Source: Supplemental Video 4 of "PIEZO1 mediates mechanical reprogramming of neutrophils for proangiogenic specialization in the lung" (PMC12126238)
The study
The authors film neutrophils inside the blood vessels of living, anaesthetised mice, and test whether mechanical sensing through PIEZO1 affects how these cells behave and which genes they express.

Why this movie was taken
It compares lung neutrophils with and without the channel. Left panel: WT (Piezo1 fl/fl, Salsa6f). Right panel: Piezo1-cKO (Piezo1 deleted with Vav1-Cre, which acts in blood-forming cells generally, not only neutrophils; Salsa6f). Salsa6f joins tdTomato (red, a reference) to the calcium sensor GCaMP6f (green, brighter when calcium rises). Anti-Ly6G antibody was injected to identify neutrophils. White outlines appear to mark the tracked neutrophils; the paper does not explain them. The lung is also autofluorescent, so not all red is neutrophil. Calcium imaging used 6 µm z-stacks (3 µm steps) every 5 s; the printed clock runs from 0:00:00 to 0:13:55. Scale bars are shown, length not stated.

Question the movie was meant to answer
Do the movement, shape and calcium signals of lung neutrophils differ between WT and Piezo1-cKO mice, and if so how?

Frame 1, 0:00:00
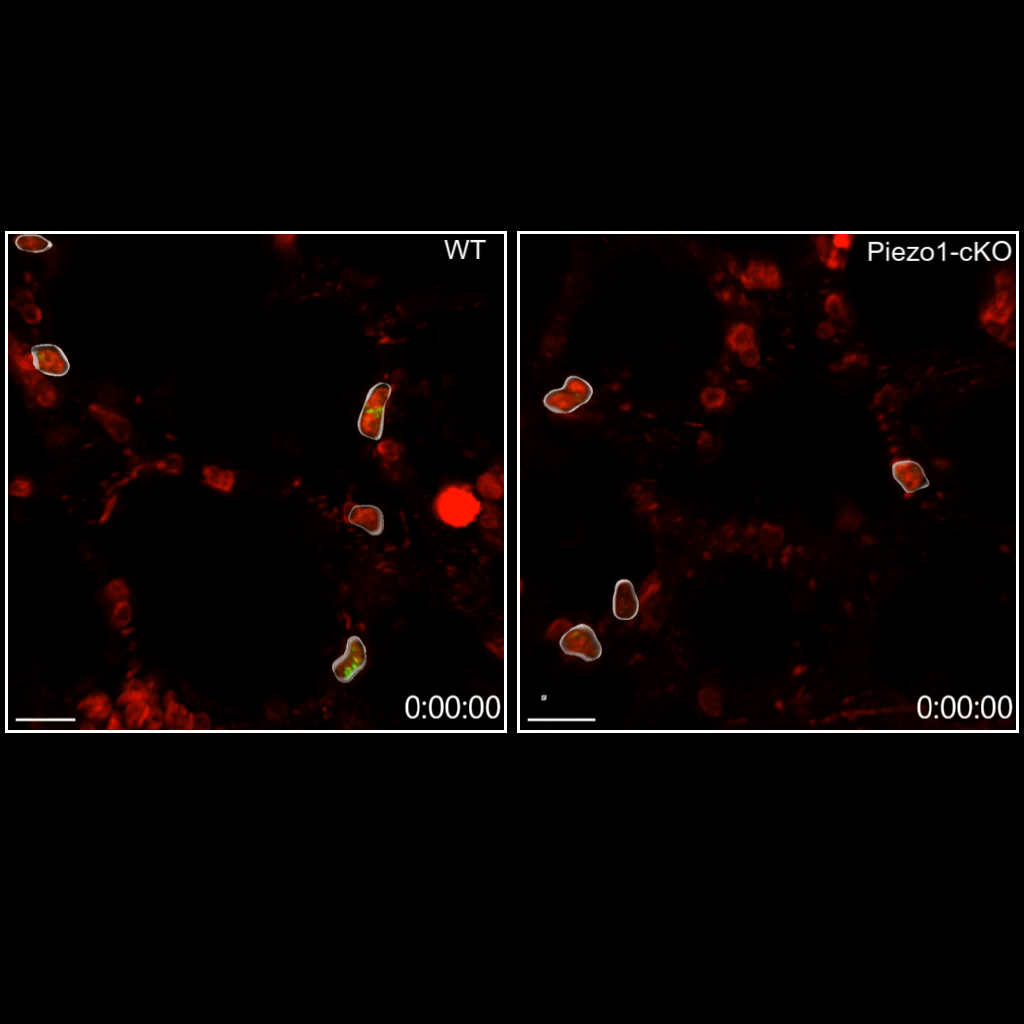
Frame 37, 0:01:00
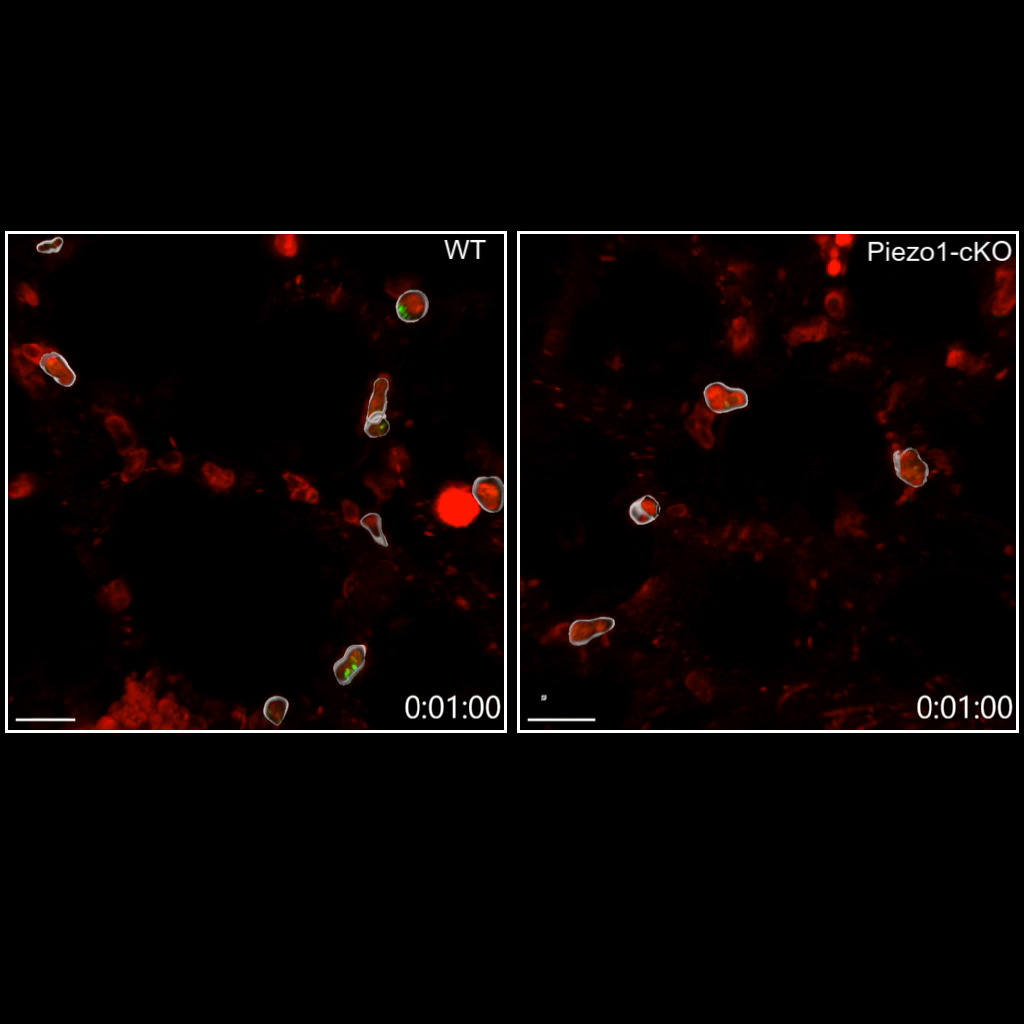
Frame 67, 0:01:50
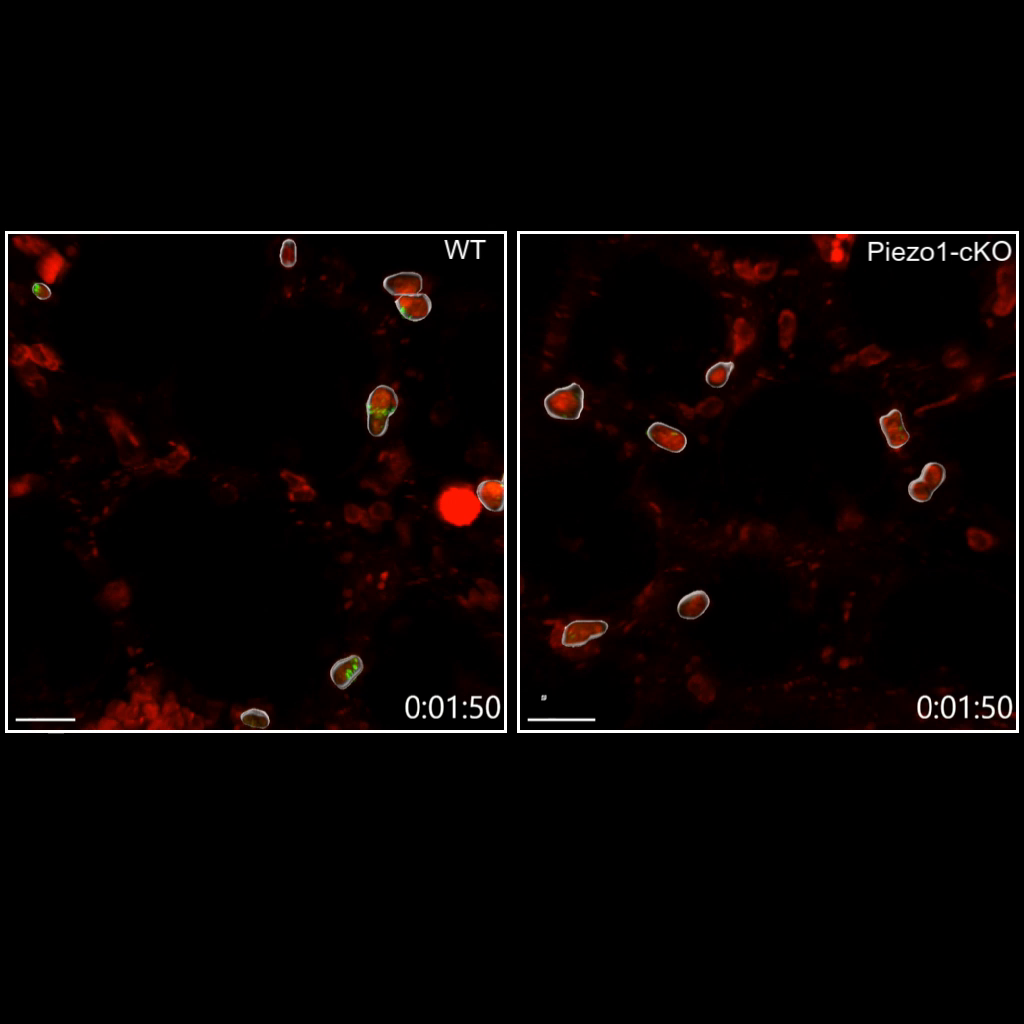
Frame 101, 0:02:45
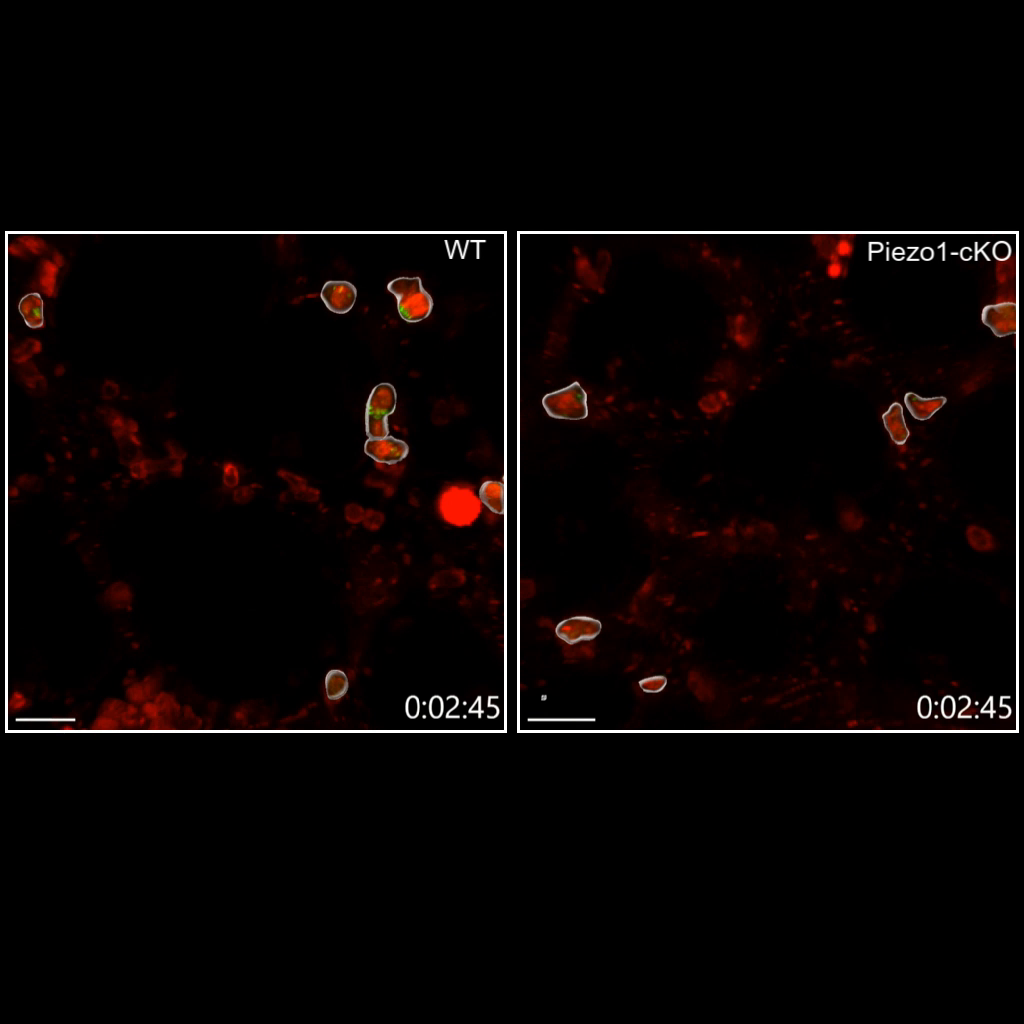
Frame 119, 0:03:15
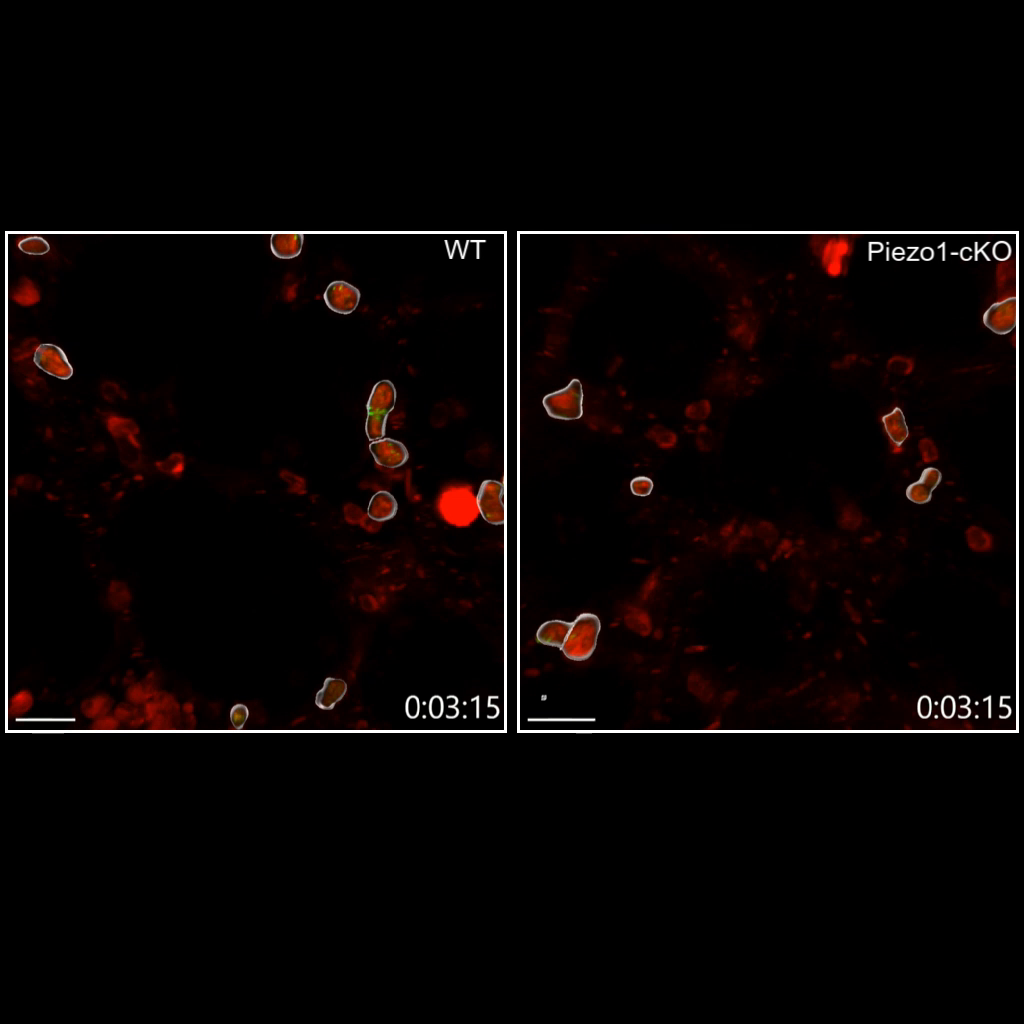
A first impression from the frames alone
Several other WT sites light up again in different neutrophils minutes apart. Seen: the lower-wall place is positive until 0:01:50, again at 0:07:30-0:07:55 and at 0:09:55-0:10:05, when a round cell lights over it, dims off it and lights on returning. The upper-left place lights at 0:01:40-0:02:40, 0:06:10 and around 0:07:15. The small sharp spot at 0:04:40 recurs in place at 0:09:50. Inference: local signal tracks position more closely than deformation, so a neutrophil may be reporting a map of its vessel rather than its own shape.

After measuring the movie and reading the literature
Fixed green tissue spots mimic neutrophil calcium signals
In this lung movie several tiny places glow green almost whenever a tracked white blood cell passes over them, most likely because green-glowing tissue is displayed only inside the cell outlines, so that glow is not a reliable sign of calcium in the cell.

The decisive test cannot be run: the movie blanks green outside the tracked cells, so nobody can see from it whether these places glow with no neutrophil there. What can be counted is below.

The first reader saw the same places in WT lung light up in different neutrophils, and suggested that neutrophils report a map of their vessel. The places are real. After collapsing the movie to 168 time points and removing green expected from red, the upper-left patch is bright at 20 of 20 readable time points over three visits, the lower wall repeats its cluster of spots, and the small spot returns within about 3 px on three visits. Without choosing sites by eye, and requiring each to be fully uncovered before it is read again, 13 of 20 WT cores came on again and 6 never did; 101 of 140 readings were bright against 50 of 1,912 control windows. The reader's refutation condition, tested half against half, is not met.

Three facts favour optics over biology for the recurring sites. Green outside the outlines is at the floor of the red colour, and Methods state that a tracked-cell-only channel was made to avoid lung autofluorescence. The spots stay still, in the same small pattern, while cells slide across and leave. And cKO lung has them too, at 4 of 6 re-covered cores. A genuine transient looks different: in video 2 the arrowed cell turns green over 97% of its area and recovers, as in Fig 2B. In our movie a cell that flashed diffusely at frames 154-156 left a place that was off at 9 of 9 later readings.

Against this reading: 39 of 140 WT readings are dark although green is present, and only 9 of those are explained; brightness at one fixed place varies two- to three-fold; cells over hot spots keep a higher ratio after hot pixels are removed (0.300 vs 0.233); and some WT regions do not match in tissue coordinates. Some green is therefore probably real calcium, and a vessel feature that evokes calcium is disfavoured, not excluded.

The source of the fixed green is inferred and unidentified. The nearest opened paper, on Salsa6f T cells, already crops out autofluorescent cells before scoring local signals (PMC5747524), so the hazard is known. Removing hot pixels lowers the hot cells' mean ratio from 0.381 to 0.300 in WT, so a cell average here partly reflects where the cell sits. This is one field per genotype in display values; it does not test the five-mouse comparison. Raw green at these pixels with no cell present would settle it.

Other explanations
1. Real local calcium evoked by a fixed vessel feature (about 9%). For: tissue-fixed, recurs in different outlines, 39 dark readings. Against: on for minutes under cover, repeated multi-spot pattern, present in cKO, masked channel. Not excluded.

2. Real calcium events that do not track position explain part of the green: likely for the 6 of 20 non-recurring cores and for whole-cell elevations (7 of 883 WT and 4 of 665 cKO cell-frames); about 1% for the recurring sites.

3. One parked neutrophil counted as several (about 3%). Against: the count in a check requires the core to be fully uncovered in between. The same cell could still leave and return, since identity through gaps cannot be proved.

4. Drift, duplicated frames or chance overlap (about 2%). Against: duplicates removed, drift about 1 px, control windows 50 of 1,912, shifted maps lose the match.

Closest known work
Nearest, PMC5747524 (opened): Salsa6f in lymph-node T cells. Reports cell-wide signals and local 'sparkles' (one or two 5-s frames, median 1.9 um2), crops out autofluorescent cells, and separates their traces from sparkles. Same reporter and the same known hazard. Different: ours last minutes at fixed pixels in lung. What is left as new is only that this movie shows the hazard inside tracked-cell masks; that is a caution, not biology.

PMC13419584 (opened; 2026 preprint): Salsa6f neutrophils in LPS-inflamed lung show Ca2+ increases on entering narrow or branched segments, reduced by GsMTx4. Nearest to the reader's biological idea; no map of the same pixels across different cells in the passages read.

PMC12126238 (source, opened): whole-cell transients; no fixed sites.

PMC8437435, PMC10503216 (abstracts only): exit hotspots, no calcium in the abstracts.

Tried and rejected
A first segmentation missed many outlines (427 vs 883 WT cell-frames); headline numbers use the rebuilt one. On it, the upper-left core was bright at 16 of 17 (dark at time point 80), and in frames 274-321, when a cell only grazes the spot, pixels were hot in 24-42% of readings. My first statement that the dark readings came from objects without green was too wide: it holds for the 6 no-green readings, not for the other 39 WT dark readings. The cKO map r of 0.917 is dropped as evidence because stationary cells can inflate it; a check replaces it. Red brightness at uncovered cores (26-104) did not identify the source. Video 3 shows faint static green in unmasked liver and spleen patches, but another tissue and display. The elastin/collagen search settled nothing.

